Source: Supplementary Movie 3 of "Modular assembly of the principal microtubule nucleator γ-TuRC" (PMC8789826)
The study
The γ-TuRC is the large protein complex from which microtubules are nucleated; it contains one actin molecule. Besides structural work, the authors test what this actin does in living human cells. They used CRISPR/Cas9 in RPE1-hTERT cells to delete the first 60 amino acids of the subunit GCP6 (ΔN-GCP6), a region that binds actin, so as to keep actin out of the complex.

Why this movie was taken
It is one of three live-cell movies of mitosis: wild type (Movie 1), ΔN-GCP6 clone #1 (Movie 2) and ΔN-GCP6 clone #2 (this one). Colours are pseudo-colours: red is mNeonGreen-lamin B1, marking the nuclear envelope; green is γ-tubulin-mRuby2, marking centrosomes. Overlap can look yellow. Single panel, DeltaVision microscope, 4 min between frames. The printed clock (h:min) runs from -00:08 to 03:04; zero is a reference event chosen by the authors. No scale is given for the movie.

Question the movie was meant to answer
How do the centrosomes and nuclear envelope behave as this mutant cell goes through mitosis, and when does each change happen?

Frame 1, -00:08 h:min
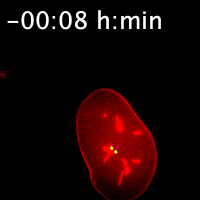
This cell still holds its two centrosomes side by side over a nucleus with an intact lamina, so it has not yet begun to set up spindle poles. Centrosomes concentrate γ-TuRC, the template from which microtubules grow. Normally, as mitosis approaches, they recruit more of it, and motors such as Eg5 push them apart along microtubules to set up the two spindle poles. Mitotic kinases then phosphorylate the lamins, the lamina disassembles, and microtubules reach the chromosomes; the lamina re-forms around each daughter genome afterwards. Here GCP6 lacks its actin-binding N-terminus, so γ-TuRC should lack its actin. The movie asks whether centrosome separation, envelope breakdown and division still happen, and when.

Lamin B1 forms an unbroken rim, so lamina disassembly has not begun. Its signal across the nuclear interior probably comes largely from the lamina above and below, since lamin B1 is membrane-anchored, and the bright patches and streaks are probably folds or invaginations of the envelope, common in interphase nuclei. Two compact γ-tubulin spots lie almost touching beside one fold, so the centrosome has already duplicated, placing the cell most likely in G2 or at the edge of prophase. They overlie the nucleus in this view but presumably sit in the cytoplasm against its surface, perhaps in a dent. A single frame cannot show whether the mutation has altered γ-tubulin recruitment or delayed separation.

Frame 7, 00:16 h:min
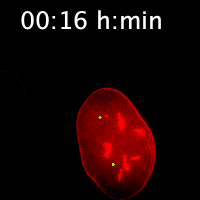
The two centrosomes split and move apart along the nucleus while the lamina is still continuous, which places the cell in late G2 or early prophase. γ-Tubulin shows them touching at -00:04 and clearly parted at 00:00, the separation the authors set as zero. They pause until 00:04, then the gap widens faster at each step, reaching roughly two-fifths of the nuclear length by 00:16. Both move, in opposite directions, and one leaves the lamin fold it lay against while the fold stays behind. A patch of lamin B1 wrinkles across one side of the nucleus at 00:00 is gone by 00:04, so it is a passing deformation.

In other human cells, Nek2 dissolves the linker between centrosomes, then Eg5 slides apart the antiparallel microtubules between them; dynein on the envelope can also pull. Separation there starts in late G2 or early prophase (PMC7262599), and chromosome condensation, unlabelled here, would be needed to tell these apart. The same motors probably act here, so loss of the GCP6 N-terminus does not prevent separation. Neither centrosome visibly gains γ-tubulin, and the lamin B1 rim remains unbroken, so lamina disassembly is not yet evident.

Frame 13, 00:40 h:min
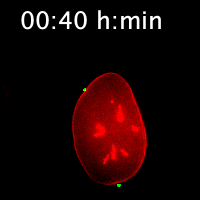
The centrosomes spread to nearly opposite ends of the nucleus while its lamina stays continuous, so the two future spindle poles already face each other although the cell is still only in late G2 or prophase. The γ-tubulin spots stand about nine-tenths of the nuclear length apart, up from two-fifths. Separation slows at each step after 00:16, by roughly four-fold between the first and last four minutes. Part of that slowing may be geometry, since a centrosome rounding the nuclear edge moves increasingly along the line of sight.

The lower centrosome reaches the rim by 00:32 and the upper by about 00:36; by 00:40 the lower lies just outside the lamin B1 and the upper straddles it, supporting a cytoplasmic position on the nuclear surface. Eg5 sliding probably continues, with envelope-bound dynein, known in other human cells, keeping centrosomes close to the nucleus. The nucleus turns by about ten degrees, and one fold changes shape, perhaps under microtubule forces. The γ-tubulin spots show no lasting growth, so maturation is not yet evident. The lamin rim remains unbroken more than 40 minutes after separation began.

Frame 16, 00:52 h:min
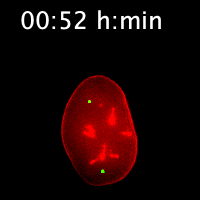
The centrosomes do not hold their positions at opposite ends of the nucleus; they move back over it while the lamina stays continuous, so the cell is still in late G2 or prophase and its pole axis is not yet fixed. The apparent gap between the γ-tubulin spots shrinks from about nine-tenths of the nuclear length to under two-thirds, fastest between 00:44 and 00:48. The nucleus also drifts sideways, but both centrosomes move inward relative to its lamin folds, so drift alone cannot explain this.

Such return is not necessarily a failure: in other human cells, forces involving microtubules, perinuclear actin and dynein oppose Eg5 and draw separated centrosomes toward a central position under the nucleus (PMC7262599). The same balance probably acts here. If the centrosomes now lie on opposite faces, their true separation could be preserved; if on the same face, they are partly coming back together. This view cannot distinguish these.

The lower folds shift shape, perhaps under microtubule forces, but the lamin B1 rim is unbroken at 52 minutes. γ-Tubulin spots remain about as compact as before, so there is no sign of maturation yet.

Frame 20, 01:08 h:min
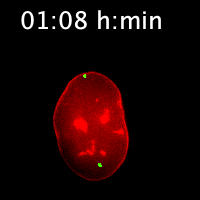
The cell restores much of its pole spacing, but one centrosome does almost all the work, and the lamina stays continuous, so it remains in late G2 or prophase. The upper centrosome pauses until 00:56, then moves back toward its end of the nucleus with larger steps after 01:00, reaching the lamin rim by 01:08. The lower one stays near its place relative to the rim and folds. The γ-tubulin gap grows from just under two-thirds to about four-fifths of the nuclear length, so the earlier inward movement is reversible.

Such one-sided movement suggests unequal forces on the two centrosomes rather than a symmetric push by Eg5 alone. In other human cells one centrosome likewise travels much farther than its partner as they separate (PMC7262599), so this need not be a mutant trait; changing depth could exaggerate it.

At 01:08 the nucleus shows shallow indentations along its sides, possibly from microtubule forces or a softening lamina, though one time point is weak evidence. The lamin B1 rim remains continuous 68 minutes after separation began.

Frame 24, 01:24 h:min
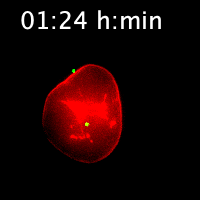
The nuclear envelope is now being strongly reshaped while its lamina stays continuous, which fits prophase. Two central lamin B1-rich folds enlarge from 01:12, spread fastest around 01:16 as strands reach the lower folds, and merge by 01:24 into one broad patch. The lower centrosome travels inward across the lower folds to the edge of this patch. The upper one moves just outside the rim, and the flank beside it flattens.

In other cells, dynein anchored on the envelope pulls it along microtubules toward the centrosomes, gathering folds there and stretching the lamina elsewhere until it tears. That is probably happening here, though the nucleus also shortens by about a tenth while widening slightly, so slack envelope from cell rounding could contribute.

The γ-tubulin gap falls to just over half the nuclear length, almost wholly through the lower centrosome, although depth is unknown. The rim on the lower flank away from the upper centrosome dims slightly but remains traceable, so lamina loss has not begun 84 minutes after separation.

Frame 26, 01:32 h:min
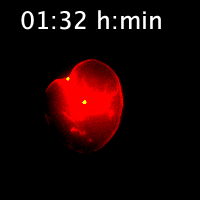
The nucleus folds up around its centrosomes while its lamina thins locally, so the cell is in late prophase, about 90 minutes after separation began, and has not yet dismantled its lamina. The lamin B1 rim shows a gap on the flank below the upper centrosome at 01:28, and by 01:32 only fragments are visible there, where it had already dimmed. The rest of the rim is continuous and total lamin B1 signal does not fall, so this is a local thinning or a small tear, not general disassembly.

Meanwhile the upper centrosome sinks into a deepening cleft in the envelope. A lamin-rich strand links this cleft to the central patch at 01:28, then broadens until the two merge. Folds gather around the centrosomes while the rim weakens away from them, which strengthens the dynein-pulling explanation; mitotic phosphorylation may be weakening the lamina too. Lamin alone cannot show whether the membranes have ruptured at the gap.

The lower centrosome moves further into the patch, and the γ-tubulin gap shrinks to about a third of the nuclear length, as the centrosomes come close together in projection, unless they are separated in depth.

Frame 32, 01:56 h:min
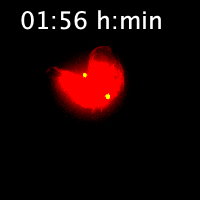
The cell pulls its lamina in around the centrosomes and then begins to lose its nuclear outline, so it is probably passing from prophase to prometaphase at about 01:52–01:56. Lamin B1 folds gather into a dense, rounded mass around the centrosomes by 01:44 as the nuclear outline shrinks. The thinned flank regains a traceable rim by 01:48, and at 01:52 two rounded lobes still bulge on either side of the cleft that holds the upper centrosome. By 01:56 both lobes have collapsed to remnants and the rim on the far lower side has gone, but the rim beside the lower centrosome persists and most lamin B1 remains, gathered rather than dispersed. This fits dynein-driven folding together with lamin phosphorylation; lamin alone cannot time membrane rupture.

The centrosomes converge until 01:40–01:44, to about a third of their 01:32 gap, then part again along nearly the axis on which they came together, slightly exceeding that gap by 01:56. Eg5 probably drives this second separation, although rotation of a tilted pole axis could mimic it. Both γ-tubulin spots grow from about 01:44 and have nearly doubled in area by 01:56, probably reflecting maturation, as Plk1 drives γ-tubulin recruitment at mitotic entry in other human cells (PMC2695007).

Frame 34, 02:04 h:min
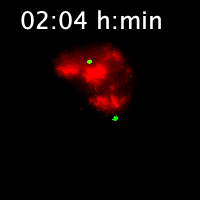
The cell now dismantles its lamina and drives its poles apart, so it is clearly in prometaphase about two hours after centrosome separation began. Lamin B1 on the right side unravels into strands by 02:00. By 02:04 no continuous rim is left, and the dense mass has split into a few dim patches within a faint haze. Phosphorylated lamins are probably depolymerizing; lamin B1 keeps its membrane anchor in other cells, so the haze may be protein dispersing into the ER. Two of the largest remnants lie beside the centrosomes, as dynein hauling envelope poleward would leave them.

The γ-tubulin gap doubles at a fairly steady pace. The lower centrosome leads until 02:00, then both move outward, clear of the densest lamin. Eg5 sliding within a forming spindle probably drives this, so the mutant poles can still separate after breakdown.

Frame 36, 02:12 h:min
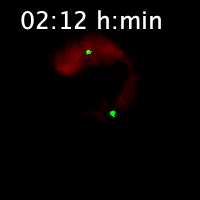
The cell finishes taking its lamina apart and clears it from the space between the poles, as expected in prometaphase with a spindle forming. The dense lamin B1 patches collapse by 02:08, leaving haze and a few strands, one running toward the upper centrosome, which supports poleward pulling by dynein. By 02:12 the strands are gone. The remaining lamin B1 is smooth and dim, forming a crescent around the upper pole and a thin arc down one side toward the lower pole.

Lamin B1 probably spreads through the ER, which in other mitotic cells is largely kept out of the spindle; spindle microtubules and chromosomes, both unlabelled here, could therefore occupy the dark centre. Why the crescent favours one pole is unclear.

Pole separation levels off: the upper centrosome moves outward until 02:08, widening the γ-tubulin gap by about a tenth, then the lower one shifts slightly inward. This may mean outward and inward spindle forces are coming into balance, though two time points cannot establish a stable length.

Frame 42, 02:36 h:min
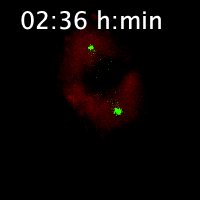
The cell now holds a bipolar spindle of nearly constant length, so it is probably aligning its chromosomes in late prometaphase or metaphase. The poles shift together toward the upper end of the cell until 02:28, then come back, perhaps through whole-spindle or whole-cell movement. Their γ-tubulin gap varies by only about a tenth and their axis scarcely turns, which strengthens the idea of balanced forces.

The lower pole's γ-tubulin spot grows by more than half while the upper changes little, so this pole either recruits more γ-TuRC or comes into better focus. From 02:20, faint γ-tubulin specks appear on the inward side of the lower pole; by 02:36 both poles have them, with a few between. Noise should not favour that side, so some γ-TuRC probably sits on spindle microtubules, where augmin recruits it in other cells (PMC9512787).

Lamin B1 haze spreads from the upper crescent around both poles. The dark space narrows to a band roughly perpendicular to the pole axis, as expected if a chromosome plate excludes it, though chromosomes are unlabelled. Neither pole elongation nor lamina reassembly signals anaphase or mitotic exit yet, 32 minutes after the rim was lost.

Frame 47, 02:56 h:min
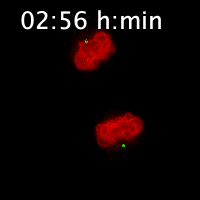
The cell goes through anaphase, divides and rebuilds a lamina around two genomes, so the mutant completes the mitotic sequence just under three hours after centrosome separation began. The poles begin to part by 02:40, stand roughly half as far apart again by 02:44, then nearly stop. Spindle elongation probably drives this, by midzone sliding and cortical dynein pulling. At 02:44 the lamin B1 haze outlines a waisted cell with a darker zone toward each pole, presumably the separating chromosomes; by 02:48 it occupies two separate bodies, so the furrow has largely ingressed.

Lamin B1 then leaves the cytoplasm for the two daughter masses, gathering by 02:52 and forming bright rims by 02:56, probably as phosphatases reverse lamin phosphorylation and ER membranes wrap the chromatin. The lobes and small bud could reflect normal wrapping of uneven chromatin; they are not clear evidence of missegregation.

Each daughter inherits one centrosome on its nucleus's outer side. The lower pole's γ-tubulin spot halves between 02:40 and 02:44, as the poles part, and by 02:56 both spots are small and the interpolar specks have gone. This is consistent with centrosomes shedding γ-TuRC from anaphase onward as mitotic kinase activity falls.

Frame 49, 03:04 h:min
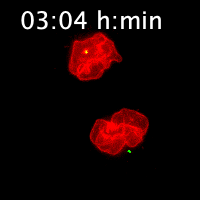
Both daughter cells are now inflating and reshaping their new nuclei, so this is late telophase passing into early G1. Each nucleus gains at least half again in projected area by 03:04. Nuclear import and chromatin decondensation probably drive the growth, while cell respreading may add flattening. Lamin B1 haze around the nuclei fades while lamin B1 in the nuclei keeps brightening, so lamina recruitment is still adding protein. Rounded lobes open into broader compartments, leaving lamin-rich folds between them. The bud on the upper nucleus persists as a pointed, attached protrusion; no separate micronucleus is visible.

The upper daughter's centrosome moves over its nucleus, whereas the lower one stays just outside a cleft. Nuclear growth, rotation or microtubule pulling could explain the difference. Both γ-tubulin spots remain compact.

Centrosome separation to lamina loss took about two hours, but loss to anaphase only about 40 minutes. Losing the GCP6 N-terminus therefore does not block division in this cell. The first interval is about an hour in the companion wild-type cell, but one cell of each kind cannot show that the mutation causes the difference.

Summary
Centrosomes concentrate γ-TuRC, from which microtubules grow. Motors use those microtubules to separate the poles, fold the nuclear envelope and build the spindle, while lamin phosphorylation and its reversal probably control lamina disassembly and re-formation.

The paired centrosomes part at 00:00 and nearly span the nucleus by 00:40. They move inward by 00:52, then mostly recover by 01:08. From 01:12 the envelope folds, probably hauled by dynein; one centrosome sits in a cleft by 01:32, and the two come closest at 01:40–01:44. A rim gap at 01:28–01:44 is local, and the lamina comes apart mainly between 01:56 and 02:08 as the poles separate again and gain γ-tubulin. Their spacing levels off by about 02:12 and holds until 02:36. Poles elongate at 02:40–02:44, two cell bodies are distinct by 02:48, and lamin B1 rims surround both daughter genomes by 02:56. Both nuclei enlarge by 03:04.

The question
The movie answers clearly for the order of events in this cell, to within one or two 4-minute frames for the sharper ones. Centrosomes separate first (00:00–00:40), approach each other while the envelope folds (01:12–01:44), and separate again as the lamina gathers and disappears (01:48–02:08). A stable bipolar spindle follows, then anaphase (02:40–02:44) and lamina reassembly (02:52–02:56), with one centrosome per daughter.

It answers only partly for envelope breakdown, because lamin B1 does not report membrane rupture, and for true pole distances, because depth is unknown. The authors date breakdown to 02:24, but the rim is already gone by 02:04; their wild-type and clone #1 times (01:32, 01:56) likewise come after visible rim loss and shortly before anaphase. Measured the same way, from separation to a broken rim takes about 64 minutes in the wild-type cell, 92 in clone #1 and 120–124 here, while the next step, to a waisted cell, takes about 32, 32 and 40–44. The delay therefore lies mostly before lamina loss, but with one cell each it cannot be assigned to the mutation; many cells are needed. Actin's absence from γ-TuRC is not shown here either.

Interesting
1. The centrosomes separate, reconverge and separate again. The wild-type and clone #1 cells do the same, closing to about a quarter of their peak gap or to overlap before lamina loss, so reconvergence is not a mutant trait. It fits the Eg5-opposing forces that centre separated centrosomes under the nucleus in other human cells (PMC7262599). What stands out here is the earlier inward excursion and recovery (00:40–01:08). The projected movement is certain; true convergence is only moderately likely. Three-dimensional tracking in many cells, with labelled microtubules and Eg5 or dynein inhibition, would test whether the mutation prolongs this phase.

2. γ-Tubulin spots grow from about 01:44, long after separation, nearly double by 01:56, and at one pole keep growing until 02:36 before shrinking in anaphase. In the wild-type and clone #1 cells they also enlarge late, around lamina loss. Confidence is moderate for the timing and low for a mutant effect, because focus and display saturation matter. Calibrated volume intensities, with pericentrin and Plk1 activity, in wild type and mutant would test it.

3. Both daughter nuclei form lobed, and one keeps a bud at 03:04. The clone #1 daughters are also lobed, but the wild-type movie ends too early to compare. Uneven chromatin wrapping or a misplaced chromosome could explain this. The shapes are clear; missegregation is a weak guess. Labelling chromosomes and centromeres and following daughters further into G1 would distinguish them.

